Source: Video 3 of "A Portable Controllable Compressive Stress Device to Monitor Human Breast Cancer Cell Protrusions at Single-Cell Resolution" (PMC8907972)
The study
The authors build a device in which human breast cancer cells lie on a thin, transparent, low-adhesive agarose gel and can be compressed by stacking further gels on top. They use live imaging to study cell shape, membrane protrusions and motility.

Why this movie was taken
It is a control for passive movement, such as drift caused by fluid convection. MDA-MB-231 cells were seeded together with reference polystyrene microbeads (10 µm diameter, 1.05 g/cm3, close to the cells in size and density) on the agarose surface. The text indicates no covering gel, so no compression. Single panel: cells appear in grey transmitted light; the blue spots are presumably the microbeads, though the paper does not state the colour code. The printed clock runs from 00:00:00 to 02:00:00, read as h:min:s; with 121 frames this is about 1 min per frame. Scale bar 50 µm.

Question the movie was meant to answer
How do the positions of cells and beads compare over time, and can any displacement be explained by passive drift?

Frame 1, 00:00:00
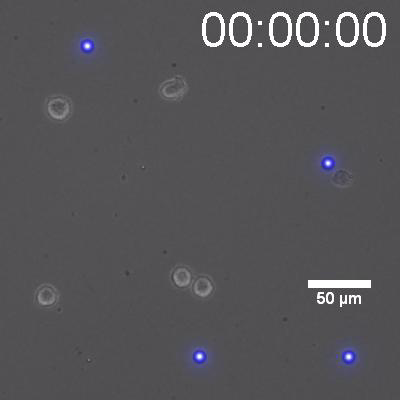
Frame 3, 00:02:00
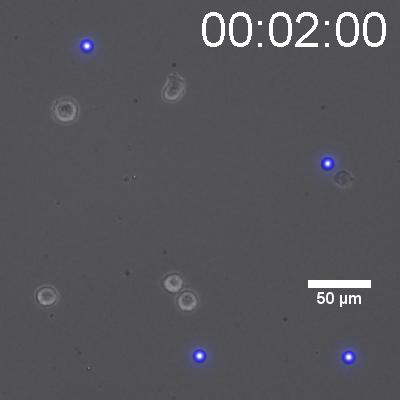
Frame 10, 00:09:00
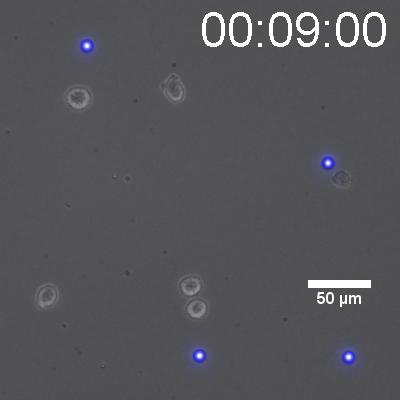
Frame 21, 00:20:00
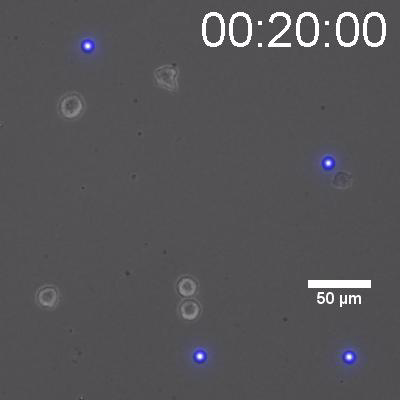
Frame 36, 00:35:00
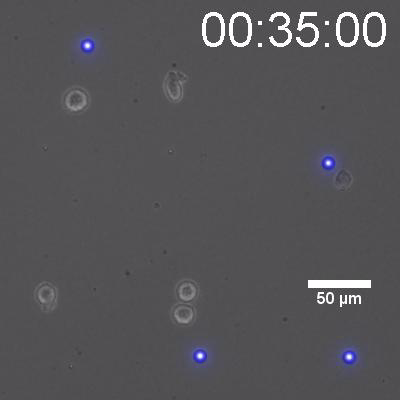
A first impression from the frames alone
Positional jitter and cell activity seem to run in opposite directions: smooth round cells jiggle, while the blebbing lower-left cell is often held still. Seen in frames: the featureless pair and the smooth upper-left cell shift by several micrometres between samples. The lower-left cell, which blebs repeatedly, is nearly stationary in long dwells, and the upper-middle cell dwells between jumps. Inference: the jitter of the round cells may be largely thermal or due to small currents, while active cells are held and move by rare jumps. Displacement alone would then be a poor measure of motility in this control, and the size of minute steps could even rank passive cells as more motile. Only four objects are available, so the relation is a hypothesis.

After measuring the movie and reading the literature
Smooth cells jiggle, and stuck beads explain nothing
In one movie of cancer cells on non-sticky gel, a smooth single cell and a smooth touching pair jiggle about 3 micrometres each minute while one bubbling cell is often held still, but the most deforming cell takes the largest steps, and all four reference beads appear stuck, so they cannot show what passive motion looks like.

The decisive tests, fixed or myosin-inhibited cells and beads that do not stick, were never filmed. Cause is therefore untested; what follows covers four moving objects in one field.

The contrast between particular objects is real. The smooth upper-left cell steps 2.7 µm per minute and the smooth touching pair 3.1 µm, against 1.4 µm for the blebbing lower-left cell, with non-overlapping intervals and tracking error near 0.6 µm. The order holds in both halves of the movie. The lower-left cell stays below 0.8 µm in 35% of minutes and moves by rare jumps.

The general rule fails. The upper-middle cell, one of two visibly active cells, deforms most and steps furthest, 4.2 µm. Those steps are mostly flapping: displacement after three minutes is no larger than after one. None of four within-object tests links shape to step size, and between objects the trend is positive if anything. So one-minute displacement is a poor ranking of motility here, as the reader suspected, but not because activity and jitter run in opposite directions.

Is the jiggle passive? The beads cannot say. All four share a slow 2 µm drift but show no spread relative to one another from 1 to 60 minutes. By calculation, a free 10 µm bead should spread 4-7 µm² every minute even beside a wall. The beads are most likely stuck, so their stillness does not show that cell motion is autonomous, as the paper states. Heat alone should move free cells about 1.4-1.65 µm per minute at an assumed 100 nm gap, close to the paper's 1.76 ± 1.29 µm. About 80% of its uncompressed cells have no protrusions.

Heat does not clearly cover everything. The pair, one of three round objects, exceeds even the no-wall thermal limit in translation and rotation. The upper-left cell exceeds only the near-wall estimate, and the lower-left cell is within thermal range. Objects do not share a current above about 0.85 µm rms. Against my reading, the pair does co-vary slightly with floating specks, 1.1 ± 0.4 µm², so a small flow, about a tenth of its step variance, is likely. Weak unseen cell activity is a plausible remainder, not a demonstrated one.

The parts of the paper read report none of this. The nearest opened work, a bleb-swimming model, already says blebbing and displacement are not proportional. What is left as new is a measured case and a flaw in one control.

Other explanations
(1) Thermal. For: uncorrelated near-Gaussian steps, LL magnitude, UL below the no-wall limit. Against: pair too large in translation (1.5-2x) and rotation (about 3x); a wrong frame interval would have to be 1.5-2 min for one and 3.3 min for the other. Whole story 0.2; substantial part 0.6.
(2) Shared small currents or sloshing. Against: pooled shared variance between UL, LL and pair 0.14 µm² (null -0.65 to 0.59; upper bound about 0.85 µm rms; injected 0.8 µm found in 91.5% of trials). For, and counting against my reading: the pair co-varies with floating specks by 1.10 ± 0.39 µm² (about 2.8 SE; UL 0.49 ± 0.35, LL 0.06 ± 0.19) and specks share 0.41 ± 0.30 µm², with mean drift 0.4 µm/min. So a small flow, of order a tenth of the pair's step variance, is likely. Whole story 0.1; small part 0.5.
(3) True inverse relation: LL anchored by blebbing. For: LL versus two smooth objects. Against: UM, 0 of 4 within-object tests. 0.1.
(4) Tracking or drift artefact: error and drift far below UL and pair steps, 0.03; for UM, shape change is the main contributor.

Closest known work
Nearest opened: PMC12994749 (passages), a model of adhesion-free bleb swimming: single bleb cycles give little net motion, an estimated coefficient is 0.96 µm²/min, and intermediate blebbing moves best. Same: blebbing and displacement are not proportional. Differs: T-cell model, no bleb-free jitter, no bead control. Left as new: the measured steps in this movie and the evidence that its beads are stuck.
PMC4749172 (opened): weakly adherent blebbing Walker cells, 5.5 µm/min, faster than lamellipodial ones; adherent regime, so it points the other way.
PMC5906457 (opened): blebbing non-adherent A375 cells; no unconfined displacement measure in the passages read.
PMC3212573 (abstract only): amoeboid swimming.
Ten searches found no direct match; the search covers titles and abstracts only.

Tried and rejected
Inverse law across objects: not supported. My earlier claim that the blebbing cell overtakes UL at 20 min: withdrawn after split-half test. My earlier claim that UL clearly exceeds heat: narrowed, it does not pass the no-wall limit. Pairwise flow test was weak (1 µm injected gave r = 0.16), redone pooled and with floating specks; specks are matched by nearest neighbour within 15 px, which truncates large steps. Fixed background dots as drift reference failed. Naive p = 0.019 for LL became 0.13. Step-texture correlations in pair cells (0.29, 0.35) are confounded by rotation and the neighbour. Ring irregularity of the lower pair cell is contaminated by its neighbour. Video 2's last frame nearly equals its first (0.15 vs 0.53), so it was dropped.

